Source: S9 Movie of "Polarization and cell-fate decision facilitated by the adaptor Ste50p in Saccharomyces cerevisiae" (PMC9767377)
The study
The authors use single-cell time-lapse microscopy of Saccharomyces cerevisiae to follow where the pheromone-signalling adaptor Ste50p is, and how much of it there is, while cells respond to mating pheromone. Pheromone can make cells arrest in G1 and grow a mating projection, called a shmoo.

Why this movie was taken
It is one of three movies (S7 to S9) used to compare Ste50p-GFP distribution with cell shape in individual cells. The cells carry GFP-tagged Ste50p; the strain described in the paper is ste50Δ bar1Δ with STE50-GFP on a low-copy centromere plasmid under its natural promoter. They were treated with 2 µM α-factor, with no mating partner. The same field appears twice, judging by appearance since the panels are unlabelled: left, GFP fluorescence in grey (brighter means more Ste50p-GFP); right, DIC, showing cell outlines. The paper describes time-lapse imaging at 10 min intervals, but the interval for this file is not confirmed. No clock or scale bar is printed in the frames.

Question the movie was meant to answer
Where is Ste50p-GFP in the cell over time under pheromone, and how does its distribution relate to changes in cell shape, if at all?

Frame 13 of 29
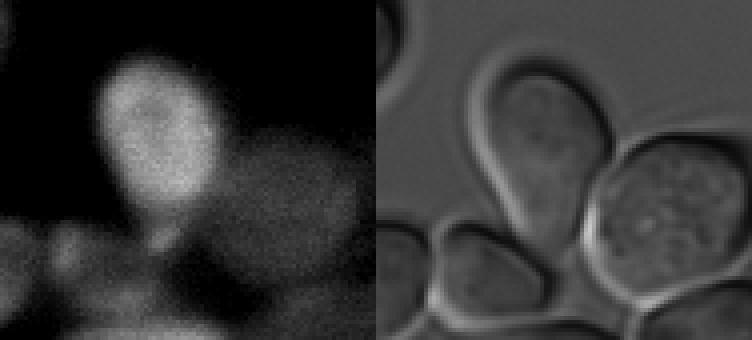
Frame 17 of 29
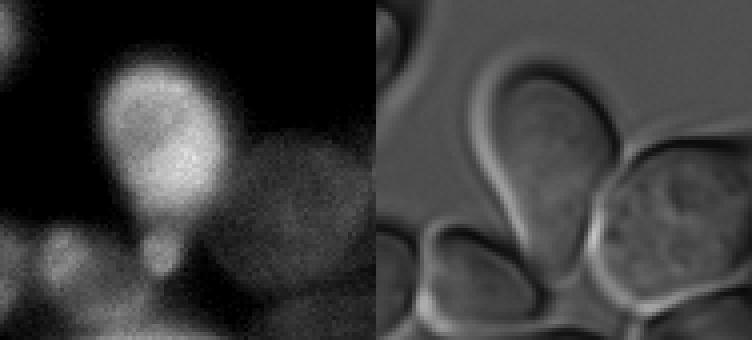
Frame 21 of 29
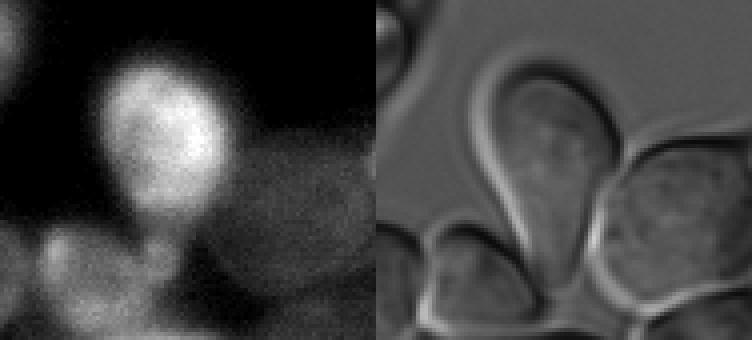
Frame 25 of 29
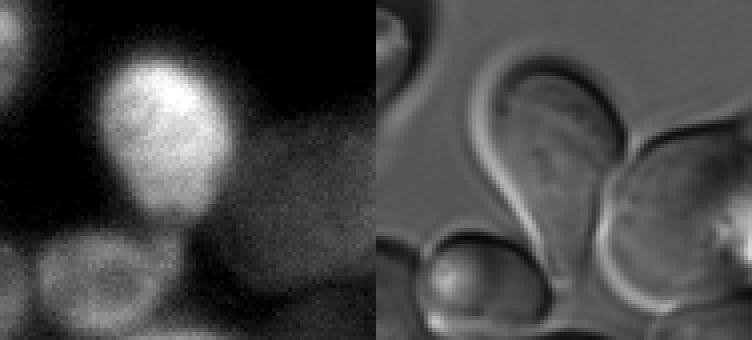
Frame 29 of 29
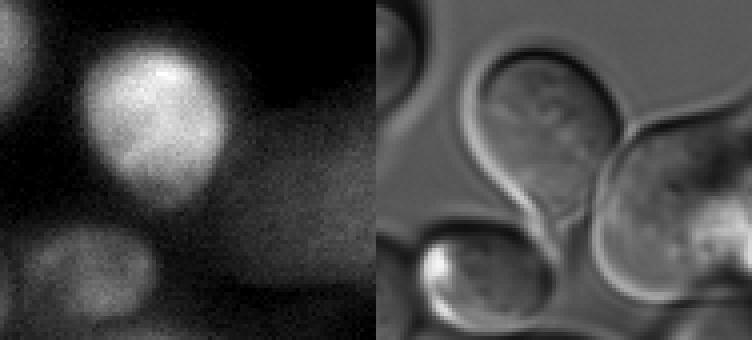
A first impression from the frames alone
A living shmoo gives up its projection: the tip empties, thins to a strand and the body rounds up. Seen: the Ste50p-GFP tip pool is faint by frame 25 and gone by the end. In DIC the taper narrows stepwise to a pointed strand, a thin line appears across the taper in frames 28-29, and the end of the body next to it dims and rounds while the rest stays bright. Known: a yeast cell wall normally holds the shape already built, and prolonged pheromone usually gives a retained or a second projection. Inference: cytoplasm withdrew from the tip, perhaps with new wall or membrane sealing the body. One version is local tip damage or leakage followed by sealing, a survivable form of pheromone-induced wall failure. Tilt or focus could mimic part of this, but the strand stays fairly sharp.

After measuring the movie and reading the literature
A yeast cell seems to withdraw from its projection
In one pheromone-treated yeast cell, the signal in the mating projection fades, the body becomes rounder and a new edge appears across the old neck with only a thin tail outside it, although the paper's length plot shows the projection as simply stopped.

What cannot be tested comes first: there is no membrane or wall marker, no z-stack, and the movie ends as the key structure appears. All claims concern one cell.

A yeast cell treated with mating pheromone builds a projection whose wall is expected to hold its shape. Up to frame 24 this cell's tip is blunt, full width and carries a pool of Ste50p-GFP. From frame 24 to 29 the tip-box GFP falls by 74%. The body's long axis shortens from 151 to 140 px and its short axis widens from 110 to 122 px. In DIC the taper narrows to a strand, and an oblique line, faint at 27-28 and clear at 29, crosses the neck where the GFP now ends. The observation is confirmed.

Several measurements cut against a simple withdrawal. Total body GFP is not lost, but it is not gained either (2386 to 2373), so transfer from tip to body is not shown. The neighbour dims by about 17% and blurs into the tip box. Upper-body edge contrast rises, so focus or shape changed. Tilt with crowding is the main rival, at about 22%; against it, a tilted cell should not get wider, and strand and line stay sharp.

The other movies separate two things. Tip GFP falls in 4 of 5 (S7, S8, S10, S22), yet in S7, S8 and S10 the outline persists with no clear line. In S17 the tip stays filled. In S22 the contents draw away from a knob and an edge appears at its base, but the empty knob remains. Collapse of the outline appears in none of the five. I infer, at about 60%, that contents withdrew and a boundary formed at the neck; pressing by the neighbour is a further guess.

Damage and sealing is possible but unsupported: published wall failures at projection tips lyse the cell, and no burst is seen here.

The paper partly reports this. Fig 3A is this cell; red arrows and the tip plot show Ste50p receding, and the text says cytoplasmic Ste50p retracts after maturation. But its length plot is flat to its last point, about when the line first appears, and it speaks of 'shmoo retention'. The outline change, strand and line are not mentioned in the passages found. Searches found no closer report. The value is modest; a membrane marker, Calcofluor and a z-stack would decide.

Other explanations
1. Tilt or sliding out of plane with crowding by neighbours (about 22%). For: the right cell and neighbour move and turn refractile from frame 24, the body shifts up about 18 px, body edge contrast changes, the neighbour dims, and inclined-sheet illumination is shallow. Against: minor axis grows, strand and line stay sharp, GFP ends at the line. Not testable without a z-stack.
2. Local wall breach with brief leakage, then sealing (about 12%). For: pheromone-treated cells can breach the wall at the tip, and the tip GFP is not recovered in the body. Against: published breaches lyse the cell; here body GFP is kept and the fall takes five intervals.
3. Only GFP or Ste50p leaves, with shape unchanged, as the paper says (under 5% for this cell). Against: the DIC outline changes. It fits S7, S8 and S10, whose outline stays by eye.
4. Division at the neck with the tip as a bud (under 5%). Against: the tip compartment shrinks and disappears.

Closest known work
Nearest: PMC9767377 (opened), same cell; reports retraction of cytoplasmic Ste50p from the matured shmoo. Left as new: the outline change, strand and neck line in this 1 cell, with a partial parallel in S22.
PMC5790295 (opened, passages): wall piercing at projection tips then lysis, with weakened wall feedback or zymolyase; here the body keeps its GFP.
PMC4199604 (opened, passages): pheromone-treated cells pressed on a surface dissolve wall locally and lyse; outcome there is death.
PMC5043577 (opened, passages): shmoo wall mechanics and reported chitin at the neck; no retraction of the projection in the passages read.
PMC2586657, PMC12363806 (search listing only, not opened): projection direction; wall-integrity control at contacts.

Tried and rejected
Automatic DIC apex tracking failed after frame 24. Half-distance taper widths were unreliable. Registration of the right cell gave implausible jumps at frames 23-27 and was not used. The S10 DIC tip threshold was pinned at the search limit, so outline retention there is by eye; its tip GFP fell from 450 to 155 (frames 27-37) while the body also fell, 650 to 516. S7 and S8 tip dimming was judged by eye. The first S22 knob measure included body blur and was replaced by tip position. Bleaching, saturation and simple defocus do not explain the whole change. Tip-to-body transfer was not supported by the totals. Seven searches found no report of cytoplasm leaving a shmoo behind a new boundary; coverage is open titles and abstracts only.

